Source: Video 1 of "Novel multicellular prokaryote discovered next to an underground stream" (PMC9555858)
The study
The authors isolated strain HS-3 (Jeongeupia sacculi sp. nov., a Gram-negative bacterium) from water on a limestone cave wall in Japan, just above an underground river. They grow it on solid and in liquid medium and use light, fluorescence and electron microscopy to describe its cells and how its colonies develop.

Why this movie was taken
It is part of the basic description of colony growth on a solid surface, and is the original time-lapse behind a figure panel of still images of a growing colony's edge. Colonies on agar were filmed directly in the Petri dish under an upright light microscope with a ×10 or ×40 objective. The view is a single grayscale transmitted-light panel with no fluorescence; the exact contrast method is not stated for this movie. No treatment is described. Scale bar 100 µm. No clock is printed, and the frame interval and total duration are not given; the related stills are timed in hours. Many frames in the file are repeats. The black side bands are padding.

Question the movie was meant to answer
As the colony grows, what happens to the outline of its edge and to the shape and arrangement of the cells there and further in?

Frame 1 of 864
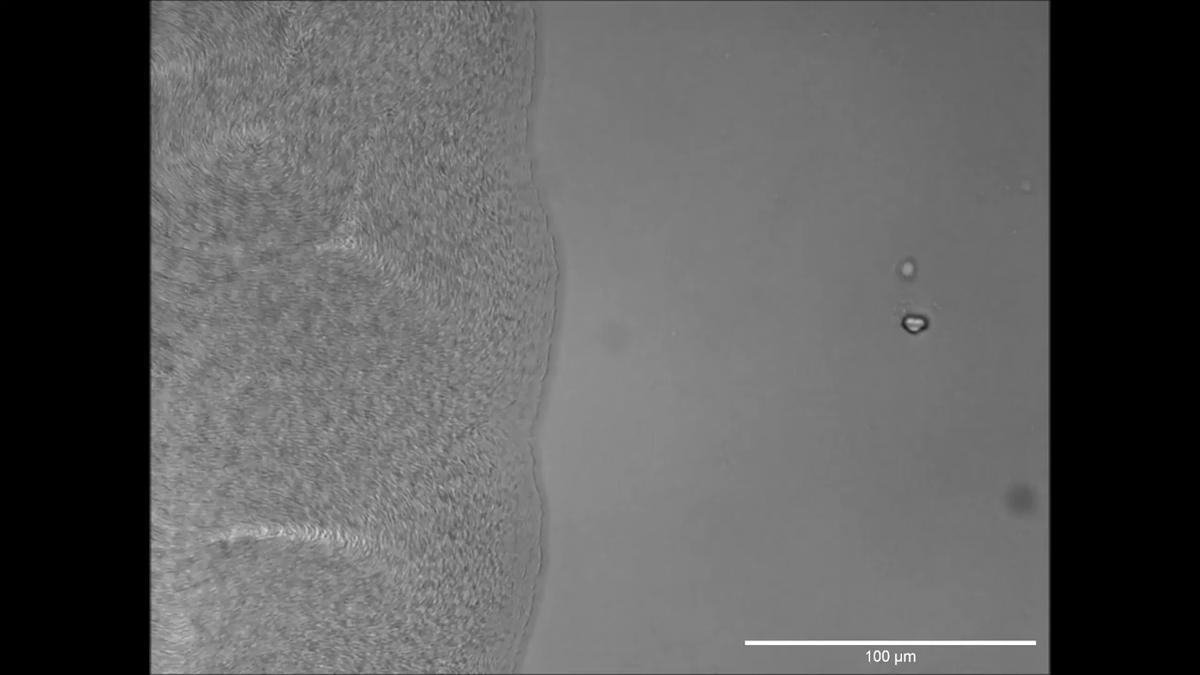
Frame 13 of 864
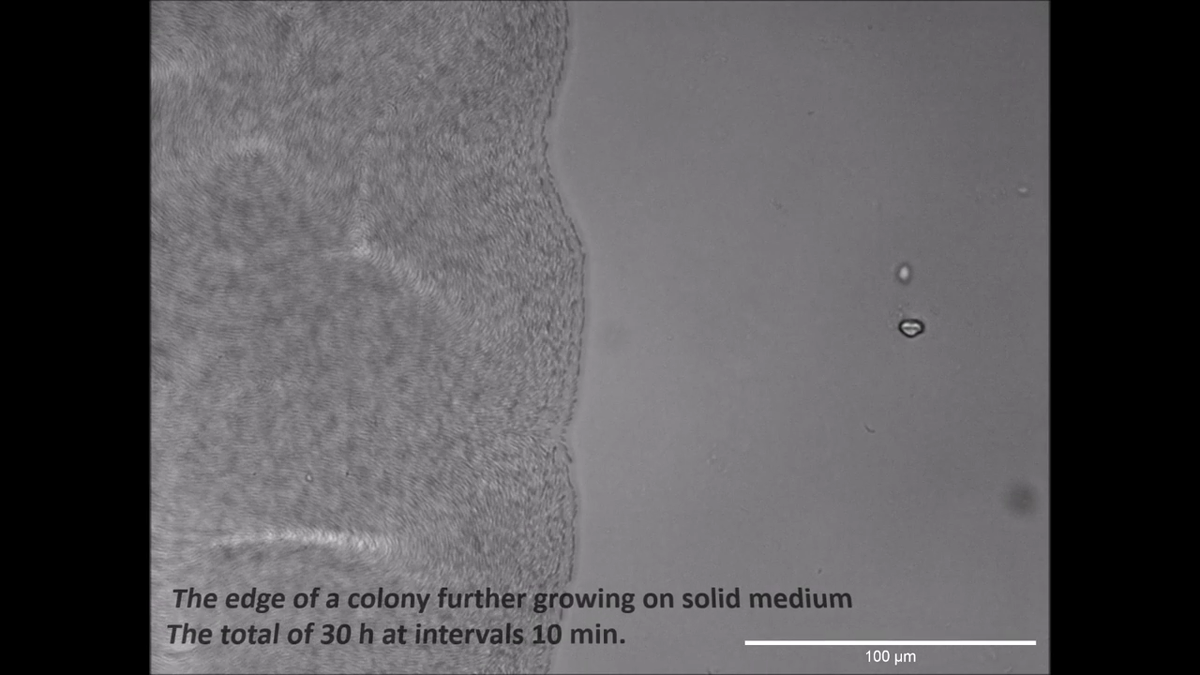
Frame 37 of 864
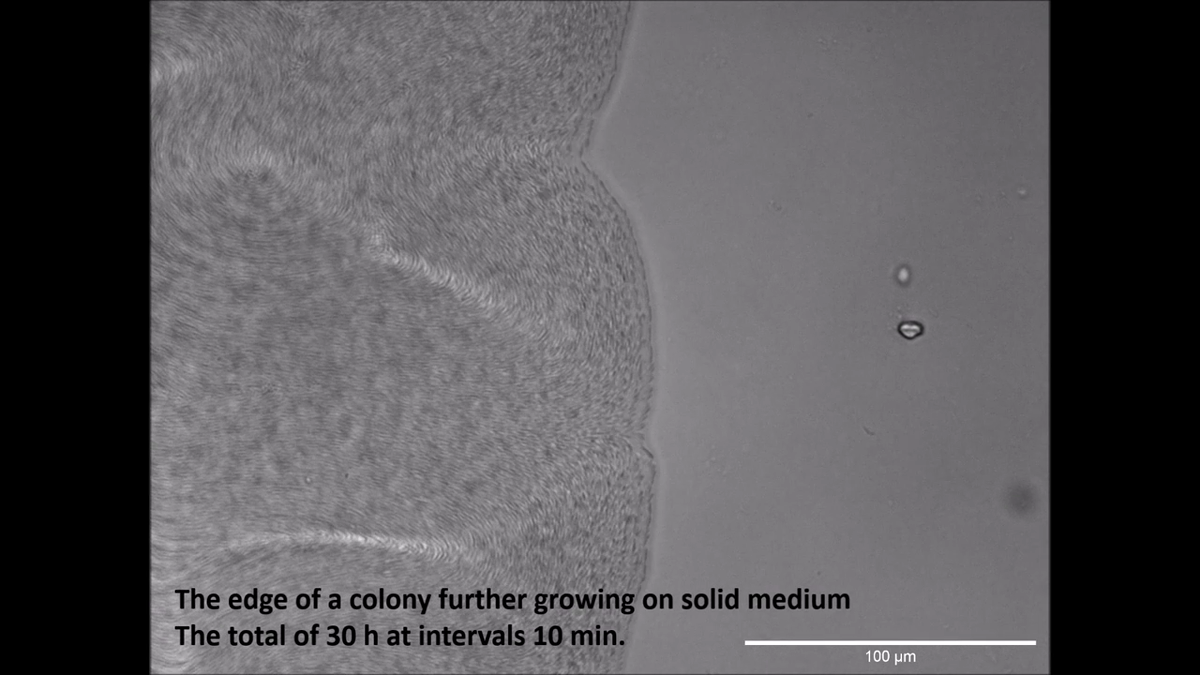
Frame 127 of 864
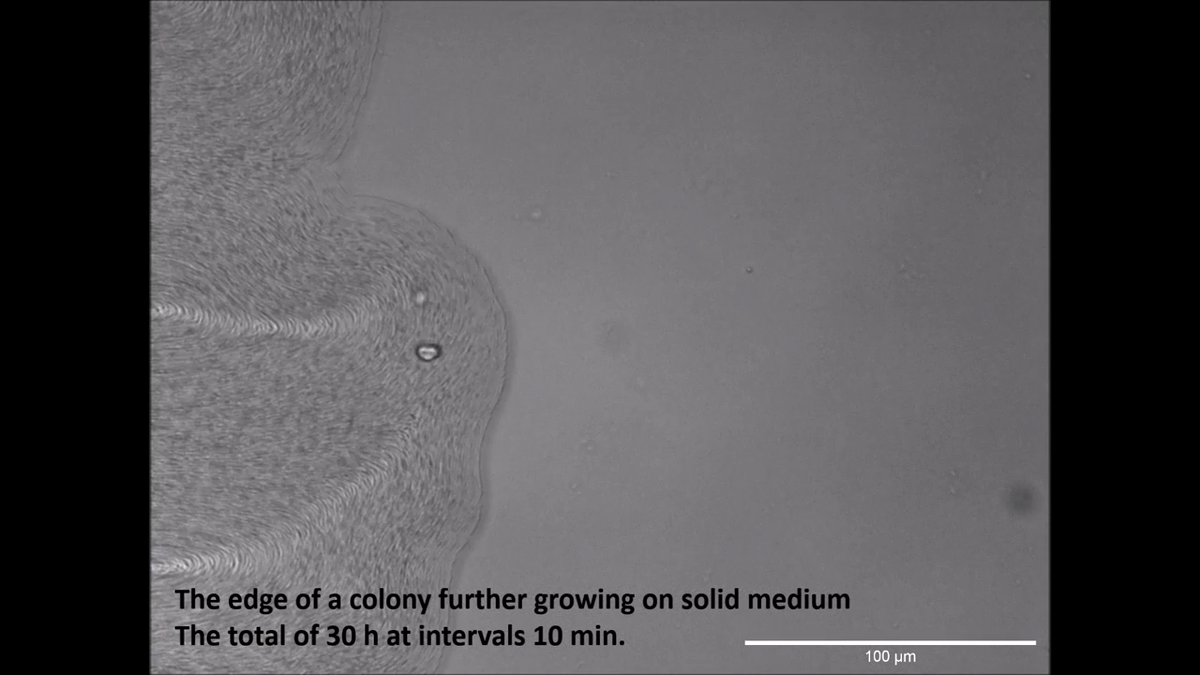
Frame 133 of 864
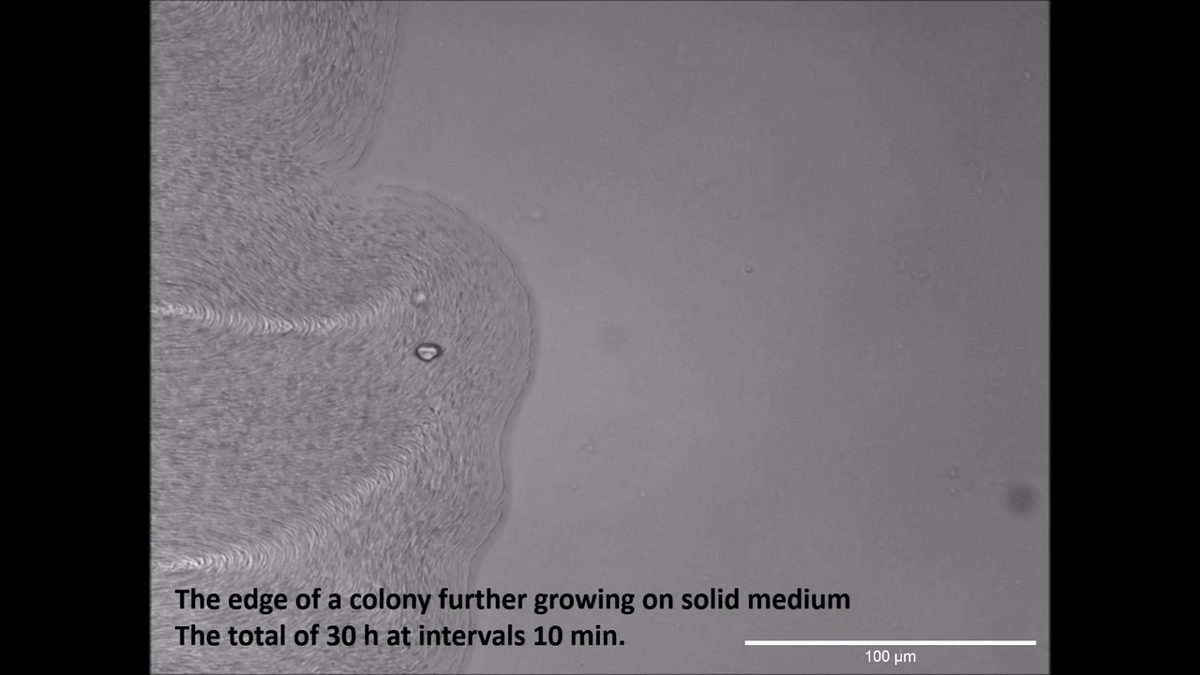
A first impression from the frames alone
Cells seem to change with age from short rods near the front to long continuous strands behind it, and the outer band later becomes strand-like too. Frames show: the grain is short at frame 1, and long rows fill the same depth by frames 74-123. Within single images (frames 157-172), deep rows look nearly continuous while cells nearer the front look short and separate. By frames 270-325 long strands reach the margin. Inference: cells may stop separating or stop dividing as they are crowded or age, so a population of short rods becomes filaments or chains that can transmit compression. The gradient inside one image is harder to blame on a global focus change, though a tilted or thicker sheet could still mimic it. This matters because the shape change could be what switches the colony from spreading to folding.

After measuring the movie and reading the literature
Cave bacteria look longer deep in the colony
In the one filmed colony of a cave bacterium the image texture changes from short grains to long strands, first deep inside and later near the edge, which fits the cell elongation the authors already describe, but no single cell's length was seen and part of the apparent change comes from refocusing.

The decisive tests, single-cell length and septum spacing, cannot be made in this transmitted-light movie, and only one colony was filmed at this scale. What can be measured is texture.

A colony of the cave bacterium HS-3 spreads over agar. The first reader saw short grains near the edge and long rows behind, later strands everywhere, and proposed that crowded or ageing cells stop separating.

At a fixed deep site the texture's correlation length along the cells rose from 4.1 to 7.3 px between frames 1 and 99 while row width fell from 2.6 to 2.0 px, so blur does not explain that rise. In tracked material at frame 97, 5 of 5 deep columns were long (5.3-11.8 px) and 3 of 3 front columns short (3.8-4.3). Across the movie, deeper texture was longer in 17 of 17 frames up to 711, but clearly so in only 8.

Several results go the other way. A one-step focus change between frames 169 and 175 lengthened the texture in 7 of 7 regions, so the strand-like edge first seen at 175 is optical. At the reader's frames 157-172 only one of two lobes shows the gradient. With alignment matched, deep exceeds front or middle in 4 of 4 frames 73-103, but the deep rows are also somewhat wider there, and frame 169 shows no difference. Late in the movie the interior texture shortens again, so it does not simply lengthen with age.

The later change at the edge is still real as texture: at frame 271, with sharp rows, the outer band measures 6.7-6.9 px against 4.5-4.6 before.

The likeliest reading is the elongation into filaments that the paper itself reports, and this movie is its Fig 3F. Alignment contributes. Tracked material stretched most near the front, 1.8-3.1 times in three hours, where grain stayed short, which suggests division or rearrangement there; that is inference. Crowding as the cause is untested and sits badly with Fig 2F, where denser plates gave shorter cells. The switch to folding is not supported: ridges and an indented edge exist while grain is short.

What remains is the order. The paper says elongation begins at the edge and shows that in Fig 3 supplement 1B; here the interior leads. One colony each way, perhaps at different ages, with surface bulges crowding the outer belt, leaves this only a modest possibility. The other two movies cannot test it. A membrane stain with z-stacks at the young edge would.

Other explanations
Contributors can coexist, so these do not sum to 100%.
1. Focus alone, about 15%. For: 7 of 7 ROIs lengthen at 169>175; deep regions are slightly blurrier at matched coherence. Against: fixed deep site lengthens as Lp narrows; edge band stays long at Lp 1.8.
2. Better alignment and end-to-end packing of unchanged rods, about 30% as main cause. For: coherence rises 0.34>0.58 with L; difference is small at coherence 0.4-0.55 and reversed at frame 169. Against: 4 of 4 frames 73-103 at coherence 0.55-0.7; strands at 295-319 look many rod lengths long.
3. Surface bulges make long cells near the edge look granular, about 25% as contributor. For: SEM Fig 2D-E shows bulges crowding the outer belt over elongated cells. Against: many front grains are oriented bars.
4. Thickness, layering or tilt: not excluded, no z data.
5. Chains rather than filaments: not separable in this movie; isolated GFP cells favour filaments.

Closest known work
Nearest: PMC9555858 (source, opened): same organism, same short-to-filament change, same movie. Left over: depth order in Video 1 (interior first) and its measurement; the paper says edge first.
PMC9553208 (Insight, opened): short cells then elongate into filaments; no depth order.
PMC6533293 (chaining B. subtilis, passages read): growing unseparated chains buckle and form nematic order; chains from the outset, no short-to-long gradient in the passages read.
PMC6180060 (E. coli active nematic, abstract only): growth orients cells along the boundary; no elongation mentioned.
PMC12106844 (E. coli colonies, abstract only): interior cells turn vertical, a caution for apparent length.

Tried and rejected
Fixed ROIs alone (material flows, so patches were tracked). First distance maps failed or lost the outline at 121 and 271; rerun in a check. First tracking script failed. Outermost 20-45 px band discarded (edge halo). Frame 49 gradient down-weighted (deep Lp 3.2-4.2). At 771-809 the edge is at the image border, so the outer bands (which are longer than the interior there, against the gradient) were not used as edge data. Single-patch L is noisy (5.3-13.7), so only trends are used. No cell segmentation: no visible septa. The earlier wording 'most regions' for the refocus is replaced by 7 of 7, and the claim that sharp focus excludes blur in the coherence test is withdrawn.

